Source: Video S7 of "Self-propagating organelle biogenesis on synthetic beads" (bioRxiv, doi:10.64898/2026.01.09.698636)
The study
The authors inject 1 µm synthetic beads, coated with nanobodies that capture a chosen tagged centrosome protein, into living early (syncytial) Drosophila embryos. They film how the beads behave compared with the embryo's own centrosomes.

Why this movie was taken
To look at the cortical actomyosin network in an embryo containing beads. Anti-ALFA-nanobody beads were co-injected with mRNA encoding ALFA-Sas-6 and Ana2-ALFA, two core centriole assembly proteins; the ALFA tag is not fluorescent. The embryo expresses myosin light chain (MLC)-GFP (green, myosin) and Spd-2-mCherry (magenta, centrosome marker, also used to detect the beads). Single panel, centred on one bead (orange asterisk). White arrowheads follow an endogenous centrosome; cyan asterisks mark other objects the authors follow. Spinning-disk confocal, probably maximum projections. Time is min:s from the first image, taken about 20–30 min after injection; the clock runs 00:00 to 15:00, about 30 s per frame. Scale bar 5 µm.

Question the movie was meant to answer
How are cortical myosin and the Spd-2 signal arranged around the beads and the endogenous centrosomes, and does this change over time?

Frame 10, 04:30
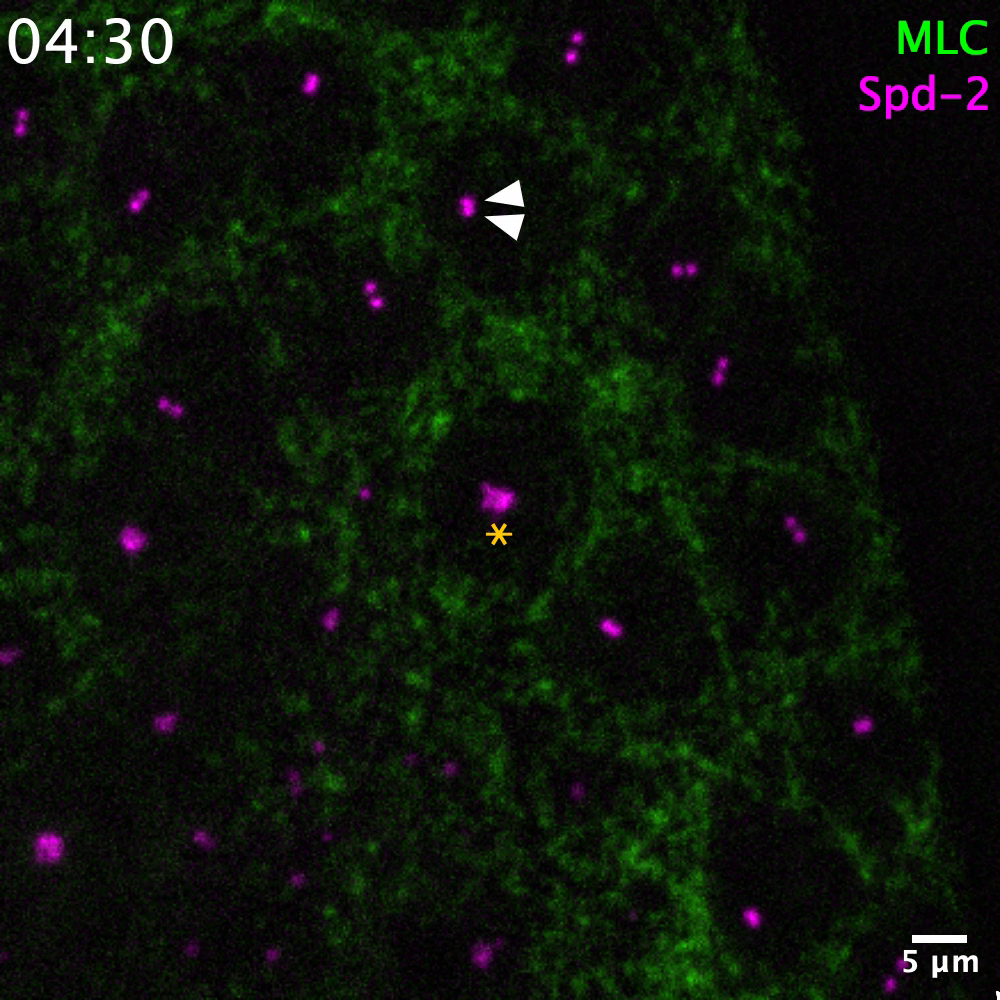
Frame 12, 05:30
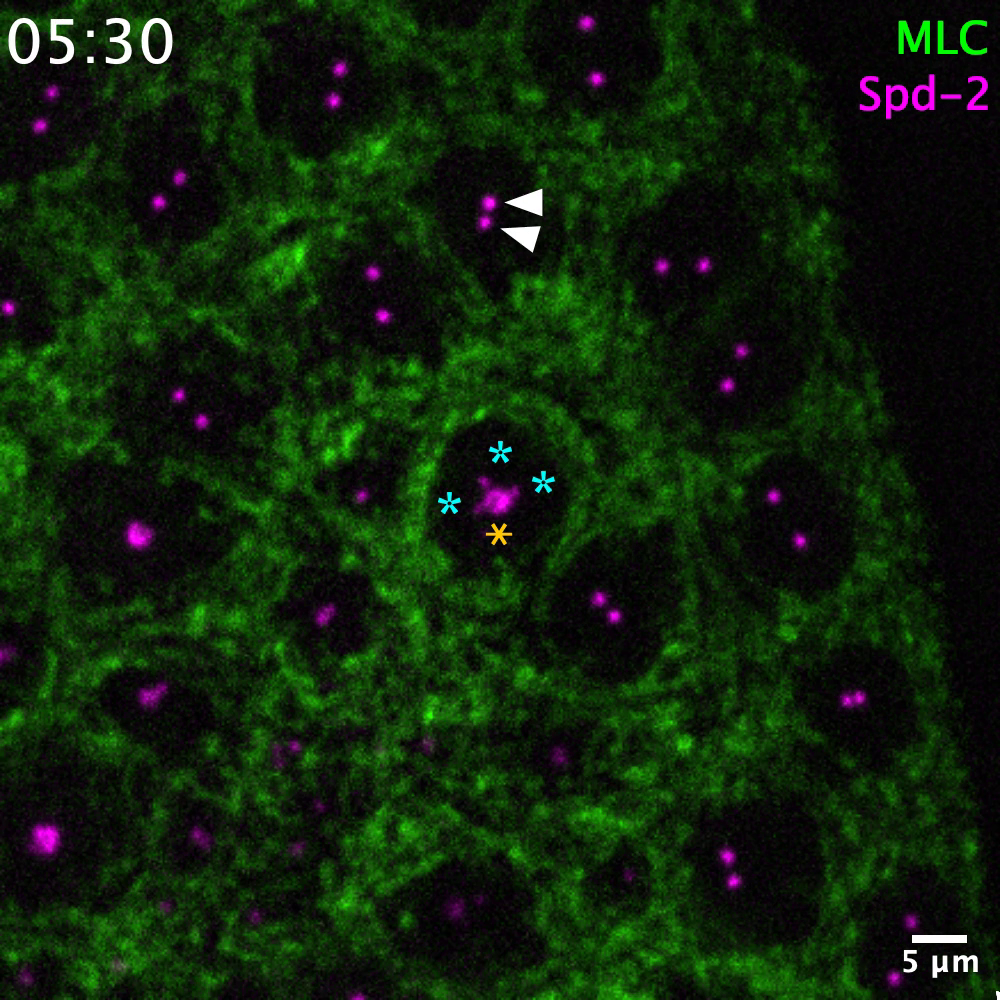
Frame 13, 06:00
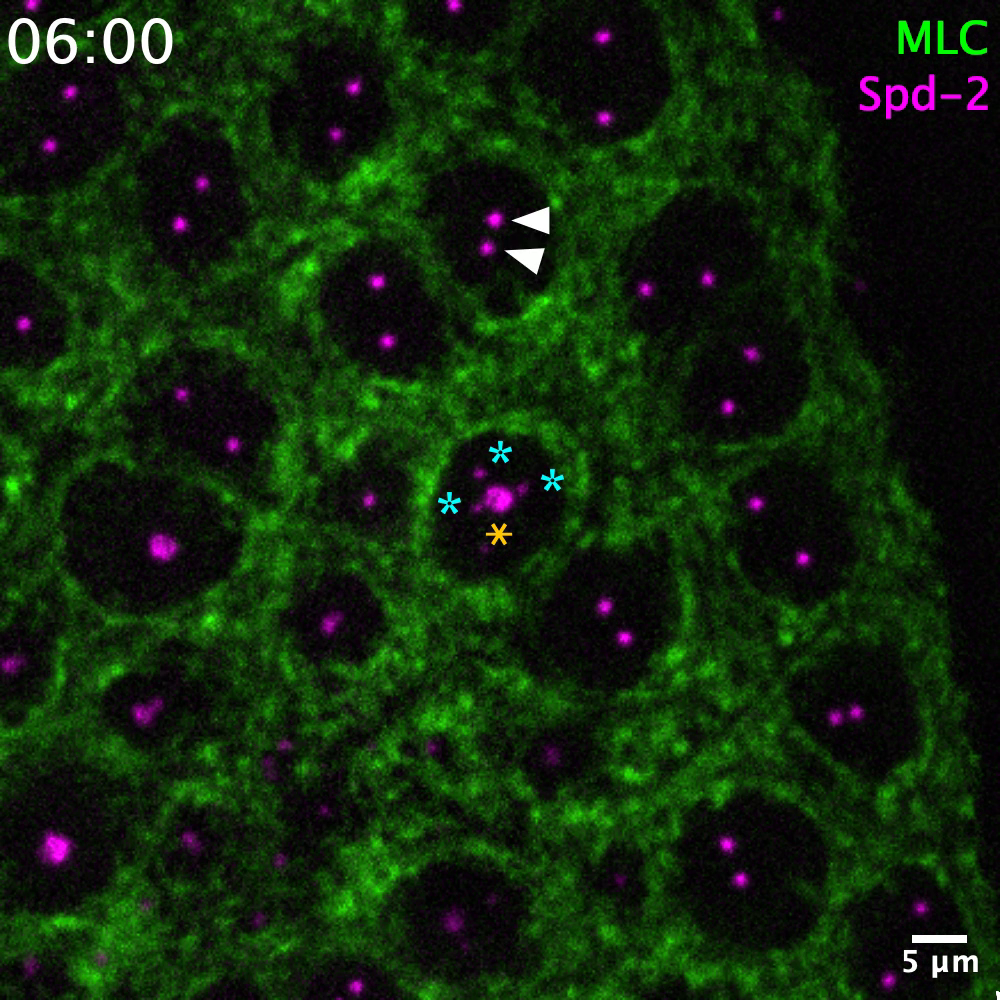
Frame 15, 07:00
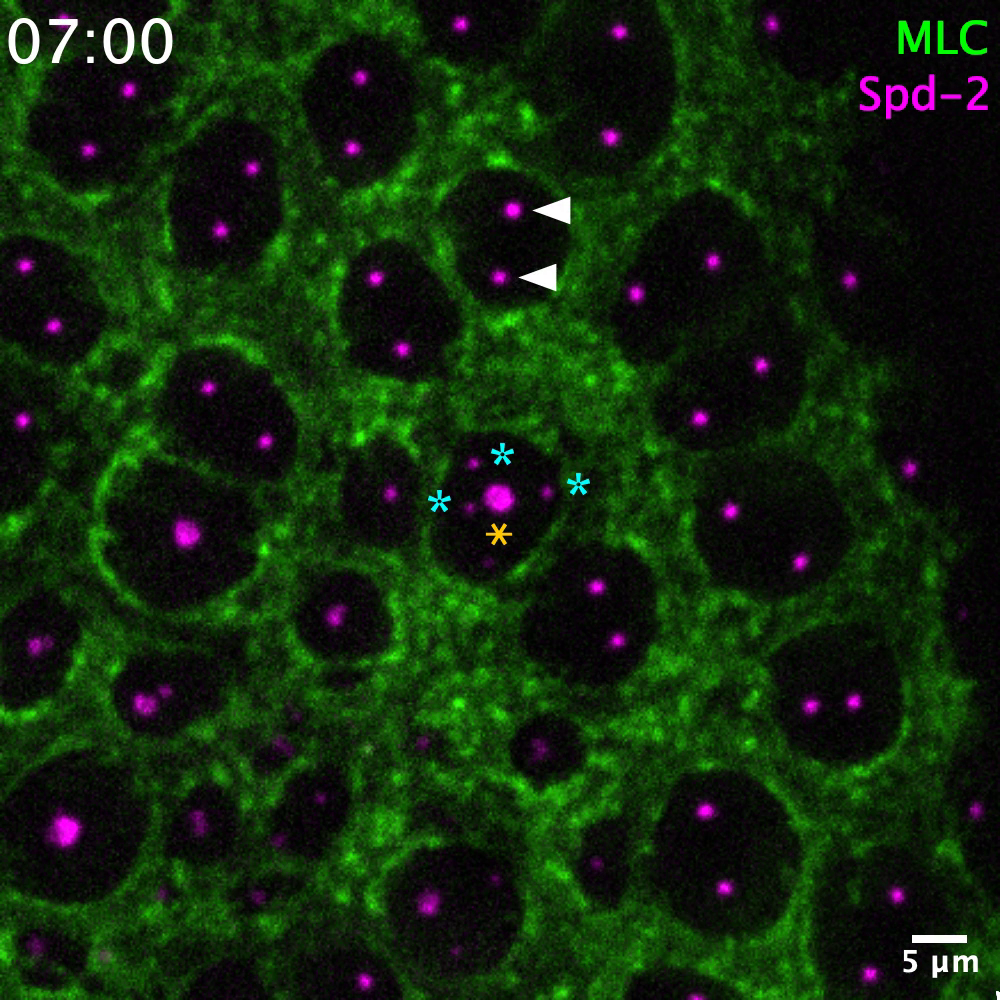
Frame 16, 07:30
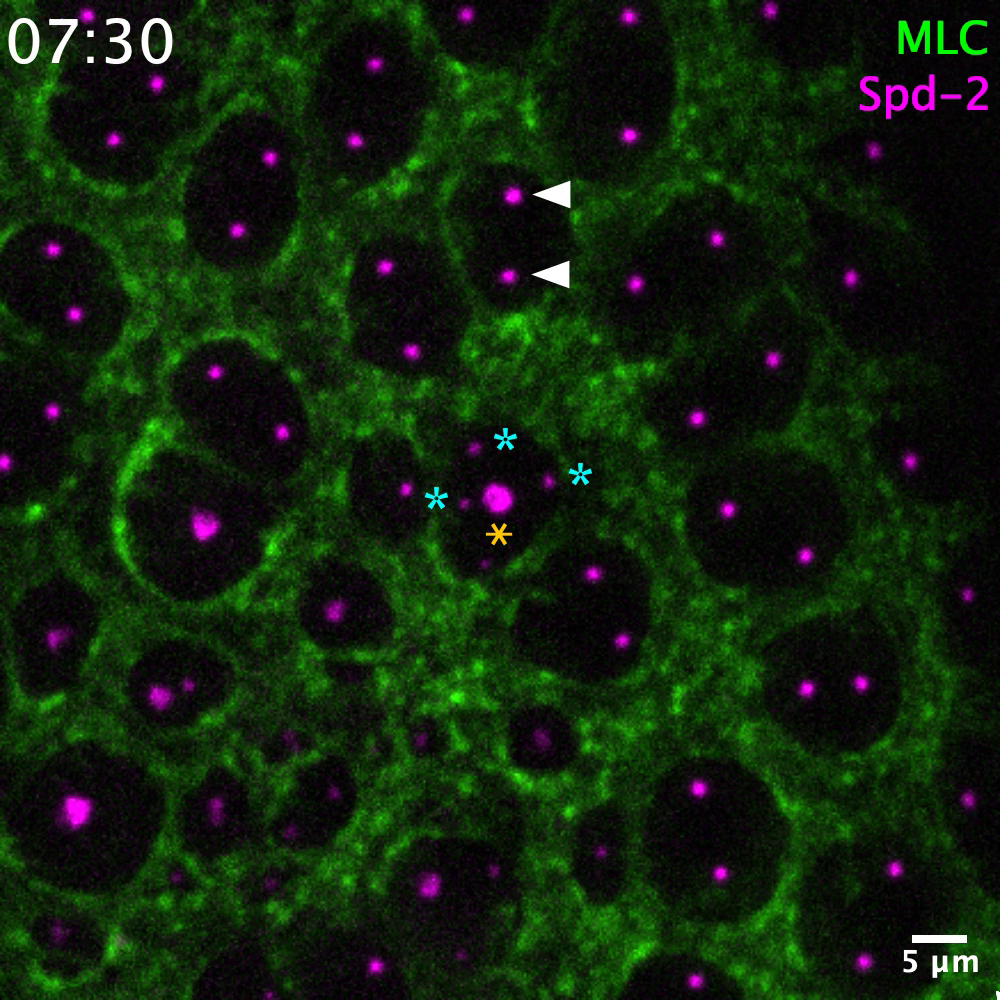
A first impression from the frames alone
Release of Spd-2 bodies is not locked to one cycle window and is not repeated by the same bead. Seen: the asterisked bead becomes lobed with endogenous disengagement and releases bodies afterwards, but releases nothing clear after the second mitosis although its Spd-2 reaches its highest level. The bright neighbour stays single through the first exit, then sheds a faint focus at about 08:30 and a second near 12:00, and neither visibly splits by 15:00. Another bead sprouts projections only at 14:30–15:00. Inference: Spd-2 amount alone does not determine release. Beads may need a seeding threshold, exhaust surface sites, or become refractory, and off-phase bodies may be scaffold rather than centrioles.

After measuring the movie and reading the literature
One bead sheds centrosome-like bodies unusually late
In this film two of three beads seen to shed bodies did so as the embryo's own centrosomes split, while one shed two faint bodies minutes later; what those late bodies are, and whether beads stop shedding, cannot be told from this film.

The decisive tests, a centriole marker on the late bodies and film beyond 15:00, cannot be run on this movie. What follows is therefore mostly about timing, not cause.

In these embryos a centriole pair separates once, as mitosis ends; here at 04:00-04:30 and 13:00-13:30. Of seven beads followed, three shed clearly detached bodies. Two of the three shed in phase: the asterisked bead is lobed at 04:00 and frees its bodies by 06:00-06:30, and a smaller bead, missed by the first reader, extends one body in the same window, which itself splits after the next mitosis. The bead said to sprout only at 14:30-15:00 does so just after the second exit, so it supports the clock.

One of the three is an exception, and it is real. The bright neighbour has no separate focus at the first exit; a faint one leaves at 07:30-08:30, and a second grows as a slow protrusion and resolves at 10:30-12:00 while the bead's Spd-2 halo shrinks. Neither splits by 15:00. Late visibility may account for part of this (inference). Another bead keeps a projection through interphase and mitosis without shedding it, which also does not fit a strict clock.

The failure to repeat is undecided. Neither bead that shed at the first exit sheds again by 15:00 (0 of 2), and both had begun by the equivalent time after the first. But only 1.5-2 minutes are filmed, and in Video S4 a bead sheds again 1-1.5 minutes after the second split with more bodies still attached. Exhaustion is thus not a general rule, yet is not excluded for these two. Spd-2 is not shown to be highest then: it ties with an earlier, clipped peak.

Video S18 is the best comparison, with reservations: it shows Asl beads in a cluster. Five bodies depart over about five minutes, 5 of 5 contain Sas-6, and the last two carry little Spd-2. Delayed bodies can therefore be centriole-like, though this is not shown for the neighbour's bodies, and its second body is later than any seen in S4 or S18. Independently maturing sites would explain the spread; that is inference, and fits the authors' immature particles.

That Spd-2 amount does not by itself set release is already answered in the paper. Compared with the preprint and with Peel 2007, what remains new is a modest timing detail resting on one late bead here, one bead in S4 and one cluster in S18, without statistics.

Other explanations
(a) B's bodies are Spd-2/PCM fragments without centrioles, about 20%, not excluded: dim, unsplit, unmarked. Against: compact for 3-7 min and brighten at the next exit; 5 of 5 S18 bodies contain Sas-6, but on other beads. (b) B's bodies left at mitotic exit hidden by the halo or outside the imaged depth, or are passing particles, about 15%. Against: second focus is continuous with a protrusion from about 09:00. (c) A and D exhausted or refractory, about 25%: 0 of 2 beads that shed at the first exit visibly shed again. Against as a general rule: S4 and S18 sources shed again and keep surface foci. (d) Release independent of the cycle, about 15%: B, and G's persistent projection, fit this. Against: A, D, E, F sprout at exits. (e) A slower second release, slower because later cycles lengthen: possible, untested. (f) Spd-2 amount alone sets release: already answered by the authors; Spd-2 beads make no CLiPs (Fig S8 legend) and Asl-delta738-851 beads make CLiPs with little Spd-2 (Fig 6C legend and text). (a)-(d) answer different parts, so figures do not sum to one.

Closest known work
Source preprint 10.64898/2026.01.09.698636 (opened) is nearest: same beads, variable CLiP maturity, repeat shedding. Left as new: only the timing of departures, from few events. PMC1885955, Peel 2007 (opened, passages): GFP-DSas-6 overexpression in fly embryos gives an extra replication round within one cycle in about 3% of centrioles; same idea of escape from once per cycle, but templated replication, no beads, no delayed departure. Abstract only, not opened: PMC9014216 (de novo centriole review), PMC7328145 (Sas-6/Ana2 particles recruit PCM, no release from a surface), PMC9156973 and PMC10898259 (cell-cycle control of Polo pulse and centrosome size; background for the Spd-2 rise and fall).

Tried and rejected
Automatic nearest-peak tracking lost B and C in fast drift; replaced by hand-anchored tracks. C still fails at frames 3 and 6-8; those values are unused. Close-pair counts include noise inside bright beads and serve only for timing. Low-threshold focus lists returned noise; raised to 10 grey, which also recovers A's known bodies. Peaks 33-36 px below A are the drawn asterisk. Clipping prevents ranking bead Spd-2 levels. I first gave right-censoring of A 75% and the novel case 0.35; lowered because A and D both fail to shed again in the time that sufficed for the first release to begin.

